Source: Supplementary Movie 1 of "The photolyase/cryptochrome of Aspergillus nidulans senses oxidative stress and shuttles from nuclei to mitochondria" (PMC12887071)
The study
The authors examine CryA, the only cryptochrome/photolyase family protein of the filamentous fungus Aspergillus nidulans, and test its part in light responses, development and oxidative stress.

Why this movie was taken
To follow CryA in living cells when hydrogen peroxide (H2O2) is added. CryA is fused N-terminally to GFP (green), so green shows where the protein is. Expression is from the alcA promoter at a moderate level; spores were grown overnight at 25°C in minimal medium with 2% glycerol. 1 µl of 10 mM H2O2 was put directly on the sample. Hoechst was used to stain nuclei, but the frames seen here show only green. Widefield fluorescence, 63x oil objective. The file opens with a title card holding two stills, labelled before and after H2O2 addition, and ends with a text card. The text card says 73 frames in 73 s; the supplement says 67 images. No clock or scale bar is seen on the two cards, and the moment of addition is not stated.

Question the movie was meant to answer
Does the distribution of GFP-CryA change after H2O2 is added, and if so how and how fast?

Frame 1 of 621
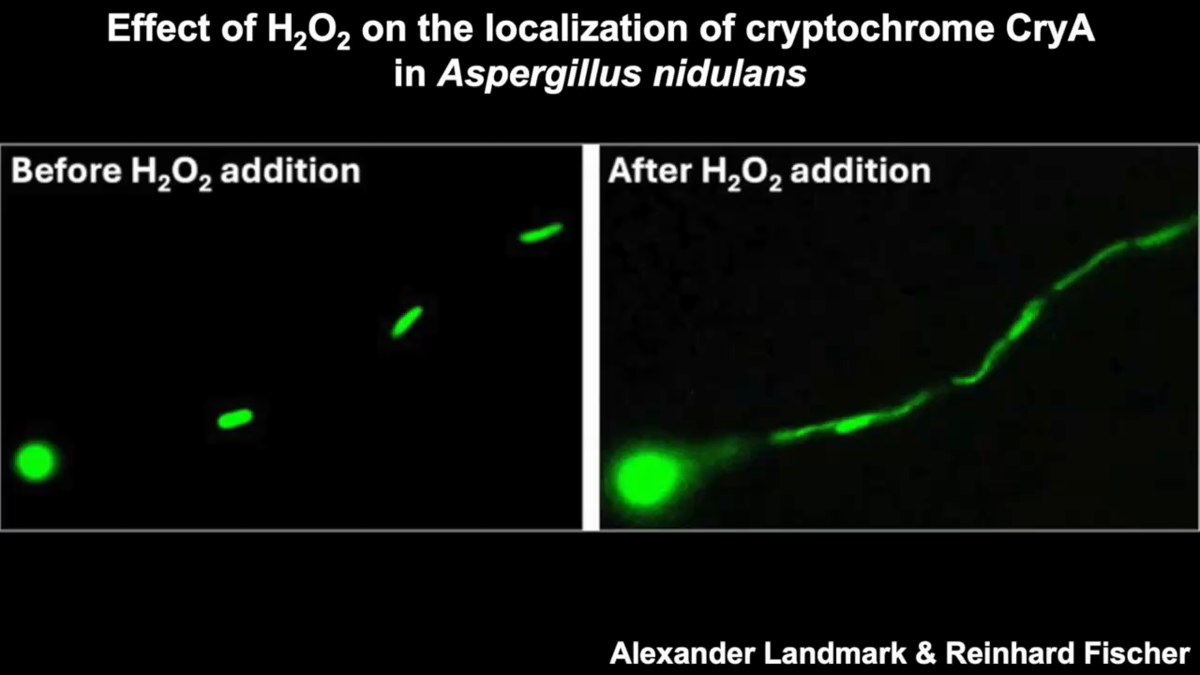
The system is a young Aspergillus nidulans germling: a swollen spore that has sent out a germ tube, a hypha in which several nuclei share one cytoplasm. CryA is a flavin-binding protein of the cryptochrome/photolyase family. Earlier work gave it DNA-repair activity and a role in restraining sexual development under UVA and blue light, both of which fit a nuclear protein. H2O2 crosses membranes within seconds and oxidises protein thiols, so the experiment asks whether oxidative stress alone, rather than light, can move CryA between compartments.

This title card shows only two chosen endpoints. Before H2O2, GFP-CryA is concentrated in three separate, elongated bodies spaced along the germ tube, almost certainly nuclei, although the Hoechst signal is not shown. The hypha between them is dark, so little CryA is detectable in the cytoplasm. The round body at the end is probably the spore, where thickness and overlapping nuclei could hide any detail.

After H2O2, GFP-CryA also marks long, thin threads along the hypha, while brighter nucleus-like swellings remain, so the nuclei have probably not emptied. The threads resemble tubular mitochondria, but ER, cytoplasm squeezed between vacuoles or deformed nuclei remain possible. The raised background suggests different display scaling, so the stills cannot show how much protein moved, or how fast.

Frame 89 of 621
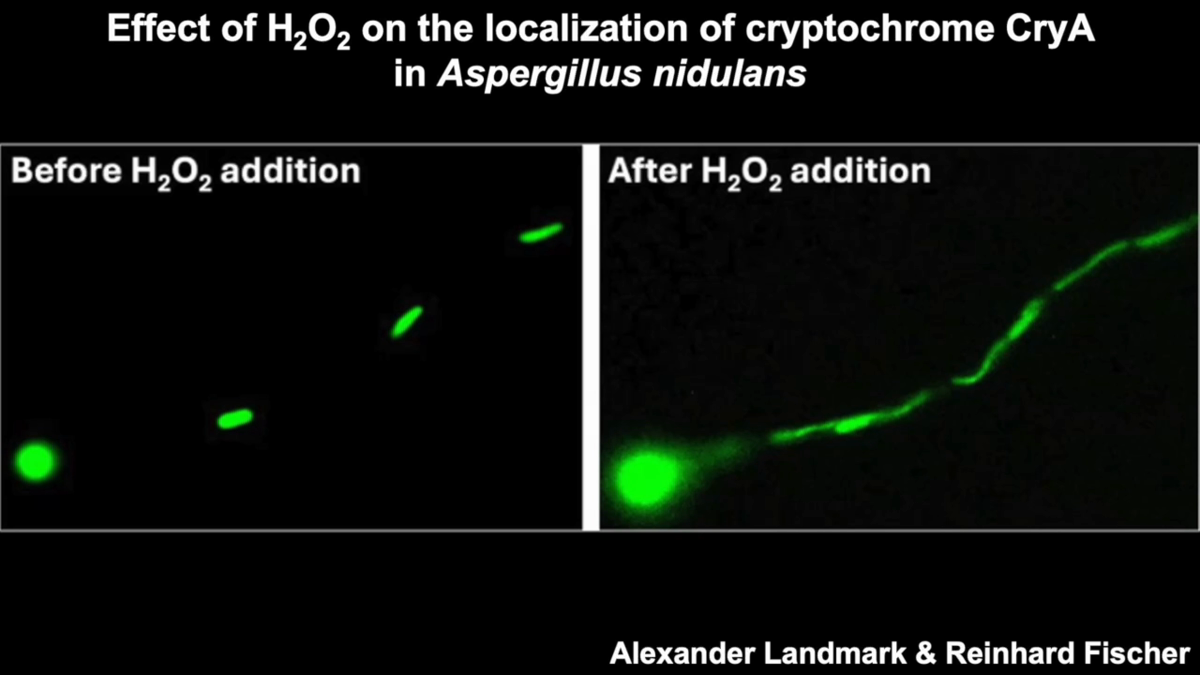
The germling shows no new behaviour here: the title card still holds the same two stills, so the unchanged GFP-CryA pattern says nothing about how stable it is after H2O2 or how quickly it formed.

The stills do allow one more inference. The three brighter bodies along the treated hypha have nearly the same spacing from the spore as the three nuclei before treatment, so this is probably the same germling with its nuclei roughly in place. GFP-CryA therefore seems to have appeared in the threads without the nuclei moving much.

The threads are narrow and interrupted by dark gaps between neighbouring nuclei. Freely diffusing protein would more likely fill the cytoplasm as a continuous haze, so this weakens simple leakage from nuclei and favours a bounded compartment such as mitochondria. Without a mitochondrial marker, stretched nuclei or ER remain possible.

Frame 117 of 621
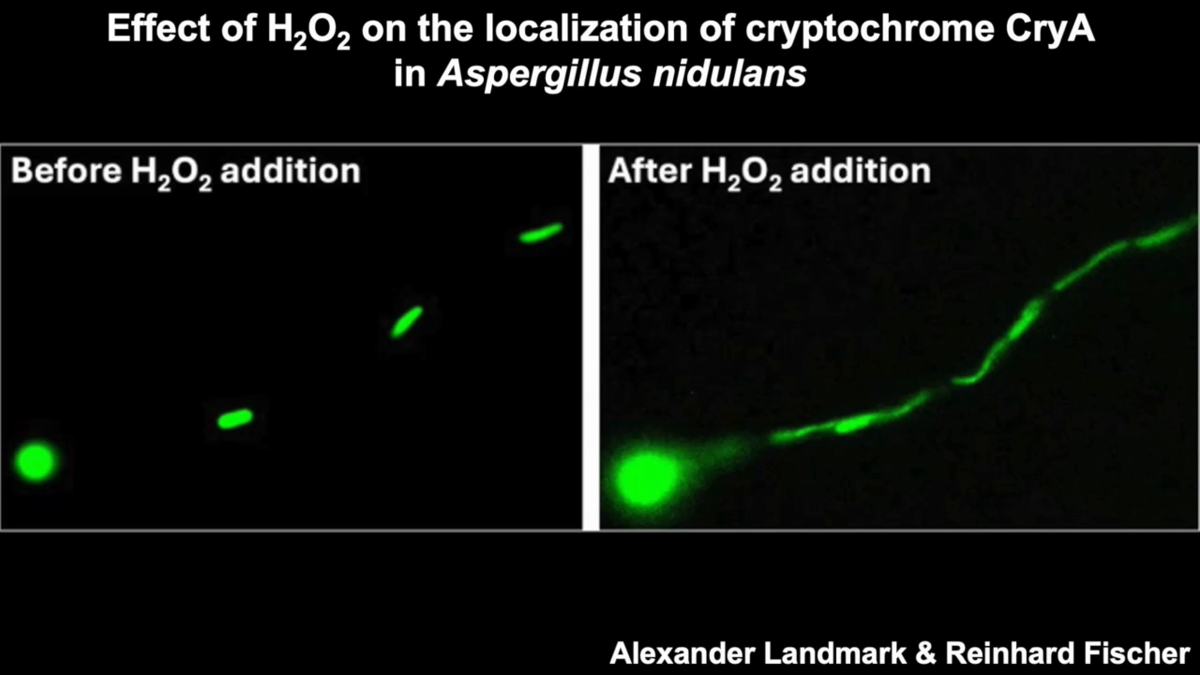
The germling has not been followed any further here: the title card still holds the same two stills, so GFP-CryA shows no movement and nothing can be said yet about how fast it responds to H2O2.

The treated still does offer two details about where the protein may be. The nucleus nearest the spore appears to lie slightly to one side of the thread, which seems to run along its flank. That fits a separate tubular organelle, such as a mitochondrion, passing a nucleus better than a nucleus drawn out at both ends, although widefield blur makes this tentative.

Next to the spore, GFP-CryA forms a soft haze in the neck of the germ tube instead of a sharp thread. This could be protein free in the cytoplasm or out-of-focus light from the bright, thick spore, so some release from nuclei into the cytoplasm remains possible there.

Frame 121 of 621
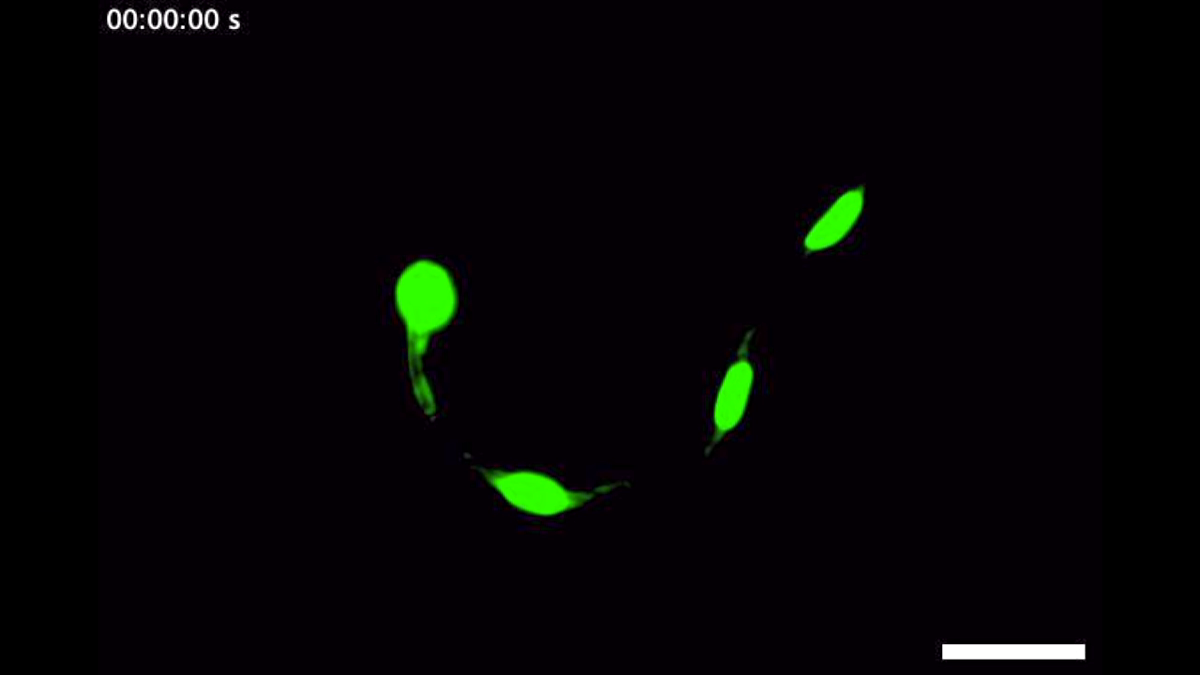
The germling at the start of the recording holds most of its detectable GFP-CryA in nuclei: three bright, spindle-shaped bodies lie spaced along a curved hypha that is otherwise mostly dark, plus the bright spore. The hypha is bent much more sharply than in the stills, but it carries the same number of nuclei at roughly similar spacing, so it could be the same cell in another posture. Either way, the stills do not show this moment and cannot serve as its baseline.

CryA is not purely nuclear even at time zero. Faint, tapering tails leave both ends of the two nuclei nearer the spore, while the farthest nucleus has hardly any. In the germ-tube neck, GFP-CryA lies in strands around a darker gap, which suggests a tubular organelle or cytoplasm around a vacuole rather than an even haze. Either a small extranuclear pool exists before stress, or H2O2 has already begun to act, since the time of addition is unknown. Tails joined to nuclear poles also keep drawn-out nuclei or connected ER as alternatives to mitochondria.

The nuclei look saturated, so modest loss of CryA from them could go unseen.

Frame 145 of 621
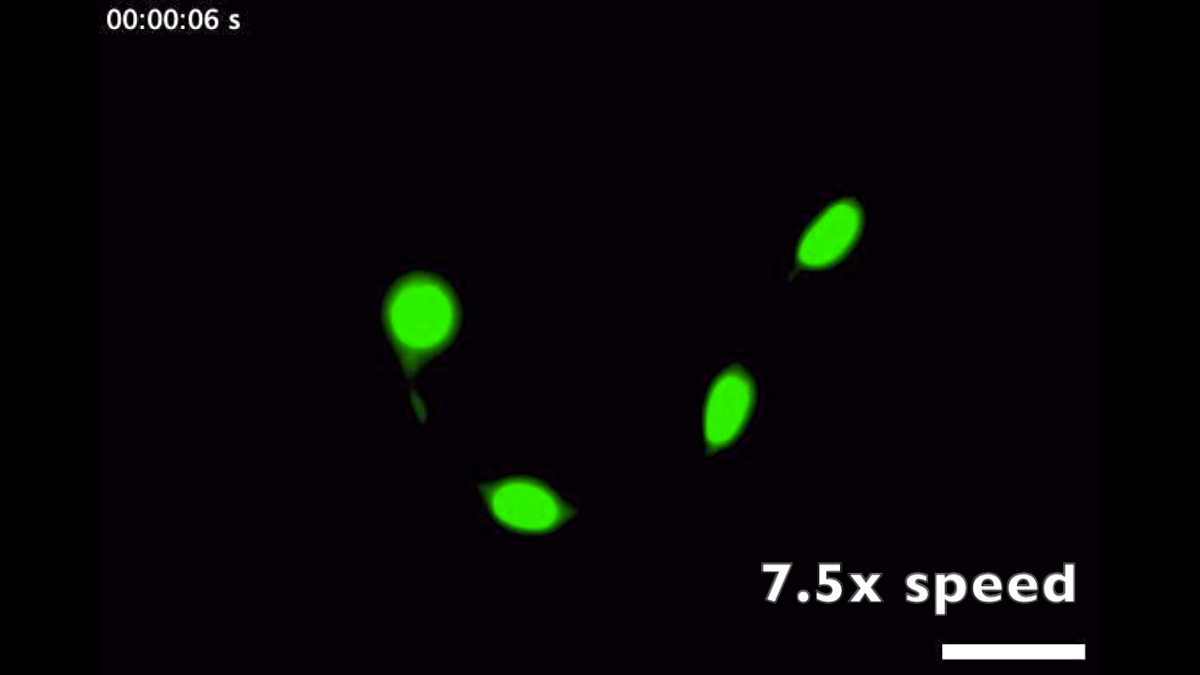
For the first three seconds the germling keeps CryA where it was, in nuclei with thin, steady polar tails. This favours a small extranuclear pool existing before stress, though it does not exclude earlier H2O2 exposure.

Between 3 and 5 s the tails and neck strands drop below detection, and the nuclei look shorter and rounder. This is probably not CryA withdrawing into nuclei: all three nuclei and the stiff-walled spore broaden together, gain soft edges by 6 s and shift the same way, as expected if the cell moved out of focus. The H2O2 drop landing could have caused this, placing addition near 3–4 s, but that is a guess. Real nuclear rounding is possible, but would not explain the spore.

At 6 s faint CryA is again visible in the neck and at nuclear tips, including a short tail on the farthest nucleus facing its neighbour. That could be early redistribution or returning focus; the soft rims are not evidence of nuclear export.

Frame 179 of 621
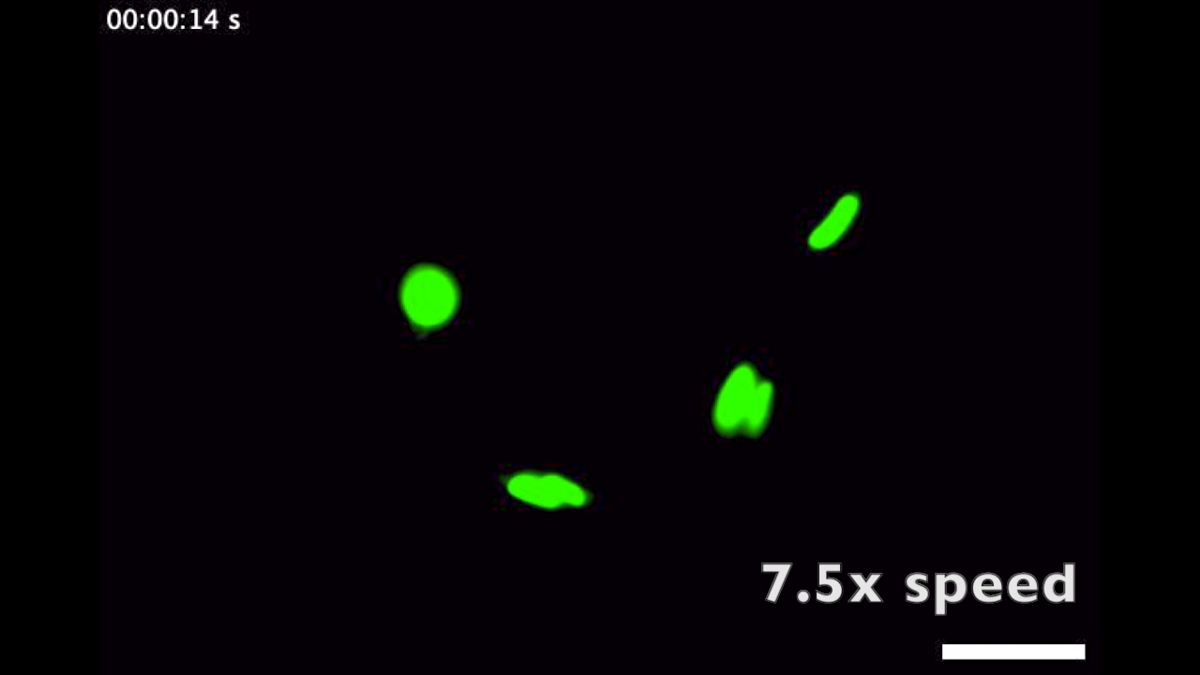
Most detectable CryA stays in the nuclei through this interval, with no sustained export. From 7 to 9 s the nuclei sharpen and narrow together while the polar tails and neck strands return, supporting the earlier focus explanation. At 9 s a faint thread also lies beyond the nucleus nearest the spore, separated from its tail by a gap, which fits a separate tubule slightly better than a drawn-out nucleus. By 10–12 s the thread has nearly gone and the tails are short, but the nuclei and spore also look smaller, and at 11 s dimmer, so a darker display setting probably hides the faint pool. Traces of thread in the neck and beyond the nearest nucleus at 13 s argue against real loss.

At 14 s the middle nucleus suddenly shows two side-by-side lobes and the nearest one becomes notched. Mitosis is far too slow to explain this. The hypha probably flexed during exposure, since the spore is not doubled; true nuclear deformation is less likely. A landing H2O2 drop could cause such a jolt, so 14 s now rivals my earlier 3–4 s guess for addition.

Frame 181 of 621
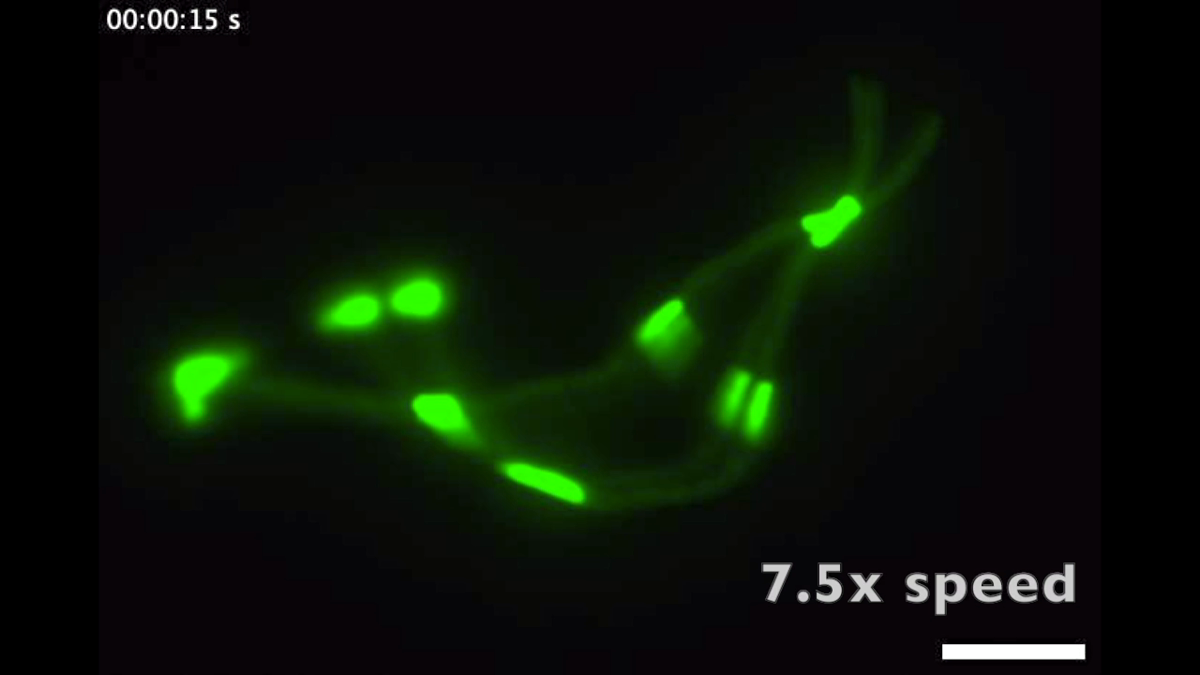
The germling is probably being thrown about by flow within one exposure, so it appears in several positions at once rather than gaining nuclei. The extra bodies line up as a straighter copy of the same cell: spacing from spore to nearest, middle and farthest nucleus stays roughly the same, while the spore end swings outward and the farthest nucleus hardly moves, as if that part of the hypha were held. No mitosis or organelle movement could do this in a second.

This far larger jolt supports the H2O2 drop landing at about 14–15 s, and makes my earlier 3–4 s guess unlikely, though addition is still not seen directly.

Faint GFP-CryA now outlines the hypha between nuclei and beyond the farthest one. Because splitting the light among positions may have altered the display scaling, this probably reveals an existing dilute cytoplasmic pool; sudden nuclear export is less likely, since most bright signal remains in compact nucleus-sized bodies.

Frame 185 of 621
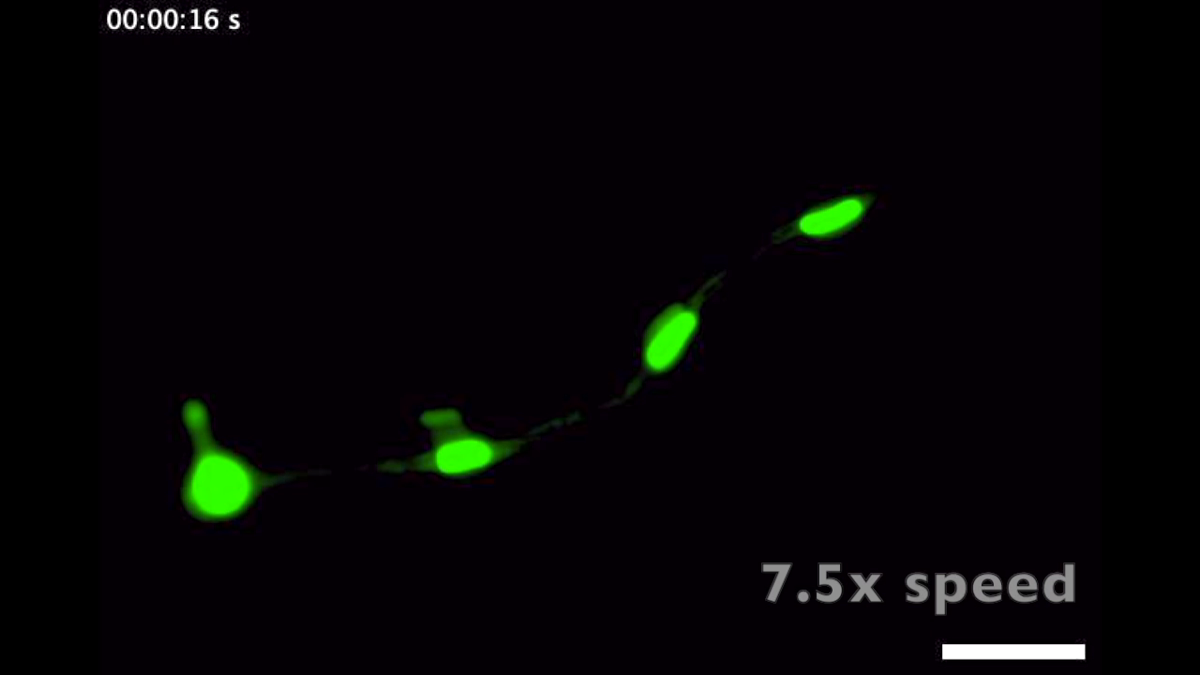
The germling has come to rest with one spore and three nuclei, which confirms that the extra bodies were the same cell caught in several positions, but it now lies in a much straighter line than before the jolt. A fainter lobe still rises from the spore and a smaller one from the nearest nucleus, both on the side from which the cell came. The middle nucleus has only a slight shadow and the farthest none, so these are probably traces of the hypha finishing its swing about its held far end, not a new bud or protein leaving a nucleus.

CryA remains mainly nuclear. The diffuse outline of the hypha has gone, which fits altered display scaling and argues against lasting export into the cytoplasm. Fine, broken threads now bridge much of the gaps between neighbouring nuclei, further than the short tails at 10–12 s. If H2O2 arrived at 14–15 s, this could be the first redistribution into a tubular compartment, but a change of focus or display after the jolt could also reveal the pre-existing pool. Only persistence or brightening would separate them.

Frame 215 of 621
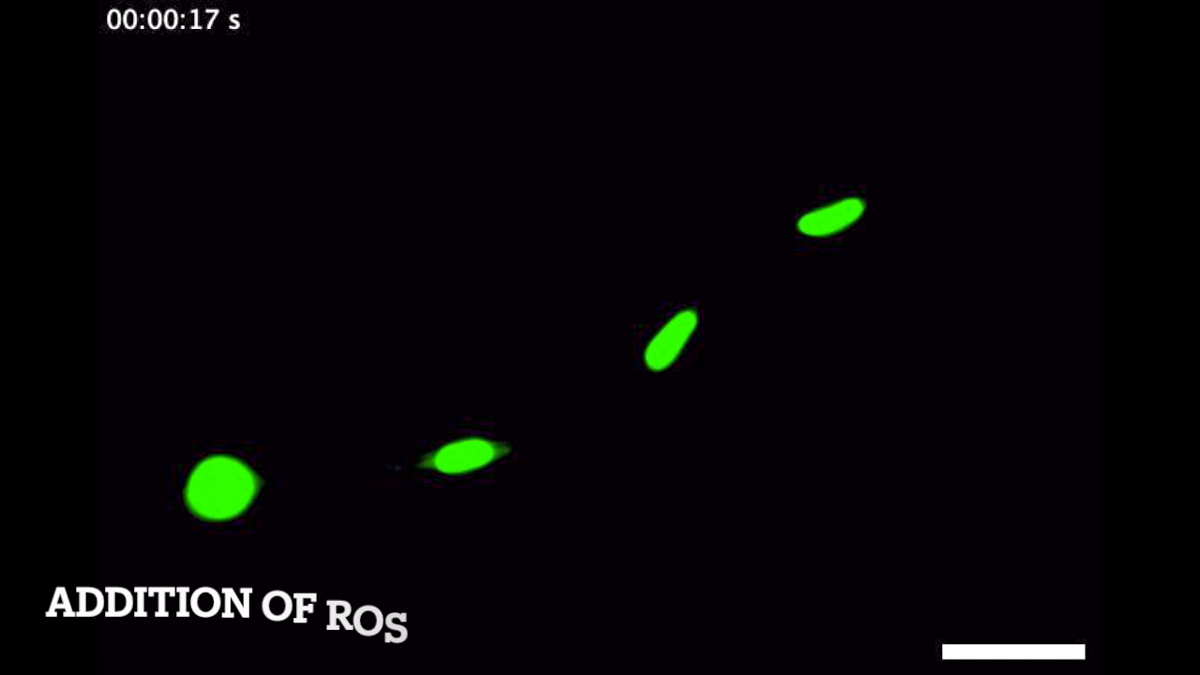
The germling has settled again with CryA almost entirely in its three nuclei and the spore, a useful reference for judging what H2O2 does. The caption "Addition of ROS" now appears at 17 s, so the authors place the treatment here. The jolt at 14-16 s was probably the drop landing or the sample being disturbed during pipetting, which makes 14-15 s a close estimate at best.

The threads that bridged the nuclei at 16 s are gone by 17 s, leaving only short tails on the nucleus nearest the spore and a small point at the germ-tube neck. CryA is unlikely to have entered and left a compartment within a second, so my suggestion of a first redistribution loses support. A dim, pre-existing pool exposed by focus or display scaling fits better. The lobes on the spore and nearest nucleus have vanished too, confirming that they were traces of motion.

The recording is held at 17 s, so the unchanged pattern does not show that CryA resists H2O2.

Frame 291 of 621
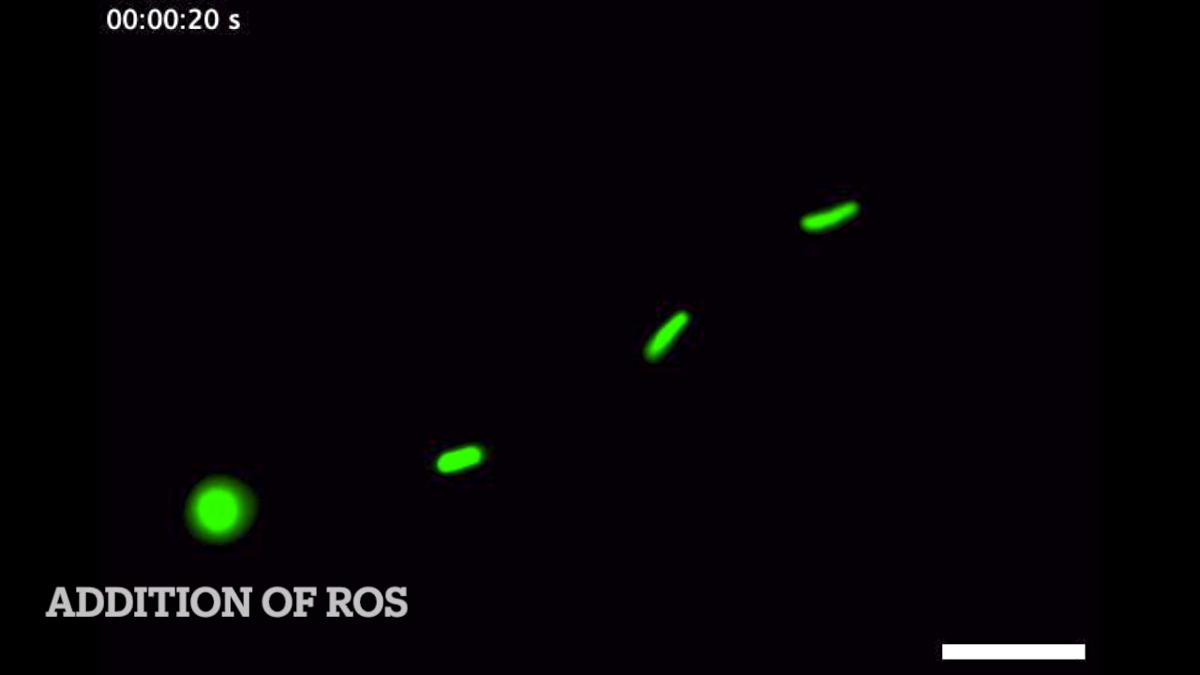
GFP-CryA stays mainly in the three nuclei for about 3 s after the addition caption, but a faint extranuclear pool comes briefly into view. At 18 s broken threads run from the germ-tube neck past the nearest nucleus to the middle one, and at 19 s they form a dim, almost continuous strand from the spore to the middle nucleus, with a short stretch at the farthest. At 20 s none can be seen.

CryA is unlikely to leave and re-enter a compartment that fast. By 20 s all three nuclei also look narrower, the nearest has lost its polar tails, and the spore's bright area has shrunk to a core within a dimmer rim. A darker display setting that cuts off everything faint would do all of this, and threads as dim as those at 19 s would fall below it. The pool therefore probably persists, and its dark gaps at 20 s do not mean that it is absent. Real early loss of CryA from nuclei, or dimming of GFP by stress-induced acidification, remains possible.

The spore end has also shifted while the nuclei barely moved, fitting another small tilt of the hypha.

